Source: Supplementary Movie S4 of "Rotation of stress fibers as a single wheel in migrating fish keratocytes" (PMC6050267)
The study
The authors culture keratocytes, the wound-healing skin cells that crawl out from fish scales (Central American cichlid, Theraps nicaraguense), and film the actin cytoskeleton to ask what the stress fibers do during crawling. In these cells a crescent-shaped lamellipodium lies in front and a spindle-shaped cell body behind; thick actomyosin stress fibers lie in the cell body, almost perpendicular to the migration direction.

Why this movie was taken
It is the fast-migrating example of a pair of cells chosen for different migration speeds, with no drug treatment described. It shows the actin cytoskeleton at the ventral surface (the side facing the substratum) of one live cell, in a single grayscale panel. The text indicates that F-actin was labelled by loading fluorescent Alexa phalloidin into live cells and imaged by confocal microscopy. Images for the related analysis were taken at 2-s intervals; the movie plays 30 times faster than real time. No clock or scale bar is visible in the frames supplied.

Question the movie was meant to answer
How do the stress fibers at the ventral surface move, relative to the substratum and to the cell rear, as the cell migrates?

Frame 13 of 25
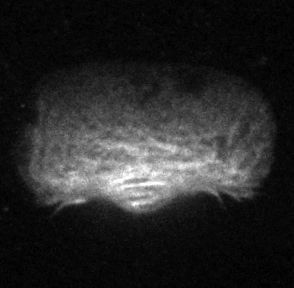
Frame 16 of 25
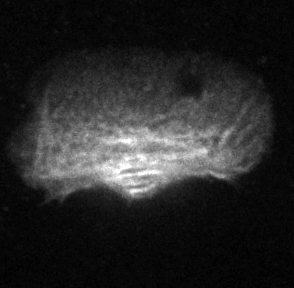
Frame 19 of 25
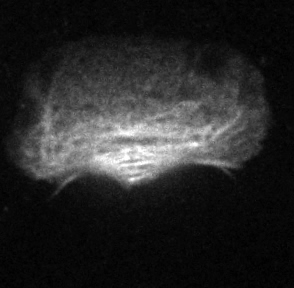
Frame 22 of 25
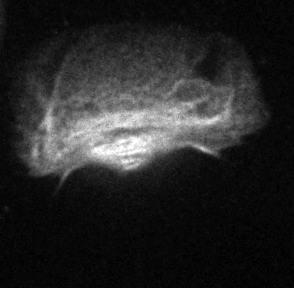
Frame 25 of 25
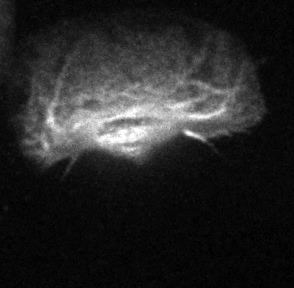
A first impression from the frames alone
A dim actin patch gains a bright rim and becomes an actin loop at the same place on the substratum. Seen: the dim patch that opens off the midline by frame 12 stays nearly fixed to the substratum. By frames 17-19 an arc borders its rear side. At frames 21-25 a closed, bright-edged loop surrounds about the same spot, with a dimmer interior, and its rear side nears the advancing strand. The notes treat the patches and the arcs as separate things. Here the arc seems to be the patch's own border. Inference: actin-poor gaps in the network may template bundles, as filaments are swept or coalesce to the rim, and the bundles then feed the contractile stack. An alternative is a membrane fold, vesicle or organelle that excludes actin.

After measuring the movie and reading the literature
Half-refilled actin gap becomes an outlined loop
In one crawling fish skin cell, one of five dark spots in the thin front sheet refilled from front to back within seconds and its still slightly dim rear part was then outlined by brightening actin strands, although a similar loop formed beside it with no dark spot seen before it.

What cannot be settled comes first. One actin channel in one optical section cannot tell missing actin from a sheet lifted out of focus, and one event cannot show cause. The internal control went against a special role for gaps: a similar loop formed where no patch was seen.

As this keratocyte advances, a dark window opens in its front sheet on the right flank, reaching 0.15 of neighbouring brightness at frame 15. It stays put on the glass, like the debris speck used as reference.

The first reader was right that a bright-edged loop later stands over the same spot, but the route is less direct. The patch first refills, in about 6 s at 2 s per frame, from front to rear: the front third overtakes its neighbours by frame 18, the middle by frame 19, while the rear third never passes 0.83 and ends at 0.71. That remainder is the loop's interior. A closed basin is present in every frame 15-25, settling near (190,91), with 74-96% of its area inside the old patch in frames 21-25. It is weakest, 0.16 deep, at frame 19, exactly between patch and loop, and then deepens to 0.30. The rear and right rims lie on or beside the old edge. The front rim is new, crossing the former patch centre. I estimate about 3% for such a coincidence, after the fact and for uniform placement.

Counts limit the wider idea. One of 5 patches in this cell gave a lasting closed loop, although one patch was still refilling at the end and another was seen only briefly. Of three deep closed basins in the front sheet, one lies on this patch, one had no patch, and the left one was not tested. The flank is coarsening into strands at this time, so outlining a weak spot may simply be what the network does. Feeding of the stress-fiber stack is not seen; the movie ends with the loop intact. A vesicle is unlikely, the patch being angular, several micrometres wide and fixed while the cell passes over it.

The paper does not mention patches or loops: Figure 3A predates them and its kymograph strip is near the midline. Five other movies gave no repeat, none a fair test. Arc formation from lamellipodial network and thinned zones in keratocyte lamellipodia are known; a limited search found no report joining a gap to a loop. The event is real, single and modestly surprising.

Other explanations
1) Coincidence: bundles form a mesh across this flank and one mesh cell lies over the old patch. For: the second loop without a patch, the weak basin at frame 19, the new front rim, a one-off. Against: a basin in every frame 15-25 and the shared rear and right edges; about 3% by the post hoc estimate. About 25%.
2) Local lift-off or ventral fold that settles, the rim being creases returning to the focal plane. For: the patch falls to 0.15 of neighbours in one optical section and clears in about 6 s. Against: the rim goes on strengthening for about 12 s and joins strands. About 15% for the loop; about 50% for the dark patch alone, which is compatible with the preferred explanation of the loop.
3) Vesicle or organelle excluding actin. For: ring shape. Against: about 28 x 28 px (roughly 4.5 um at an inferred 0.16 um per px), angular, stationary while the cell advances, refills from the front. Under 5%.
4) Drift, fading, saturation or repeated frames: not the cause; a few hundred saturated pixels at most.

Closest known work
Nearest: PMC8553091 (opened, passages), a filament-level model in which network at the rear of the lamellipodium reorganises into arcs by debranching, crosslinking and adhesion resistance. Same: bundles arise from that network. Differs: a model, no gap-outlined loops in the passages read. What is left as new: one observed case in which a residual gap and a closed loop share a place.
PMC10449835 (opened, passages): thinned gap in the rear lamellipodium of slow keratocytes. Same: thin zones in these cells. Differs: broad gap near the cell body, no bright rim reported in the passages.
PMC3086868 (opened, passages): adhesion, branched against bundled actin in keratocytes. No patch or loop in the passages.
PMC12582641 (opened, passages): the group's review of stress-fiber rotation; no patches or loops in the passages.
PMC8918985 (not opened, abstract only): membrane height by interference reflection in keratocyte sheets; relevant to lift-off.

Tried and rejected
Loop rim wholly the patch's own border: rejected, the front rim runs through the old patch centre. Loop at a different place from the patch: rejected. Loops require a patch: rejected by the second loop. Patches generally become loops: not supported, 1 of 5. Local-background-normalised pictures served for viewing only, because normalisation makes bright halos round dark holes. Basin counts in S5, S8 and S9 were too noise-dependent to be controls. Drift, fading and repeated frames as causes: rejected.

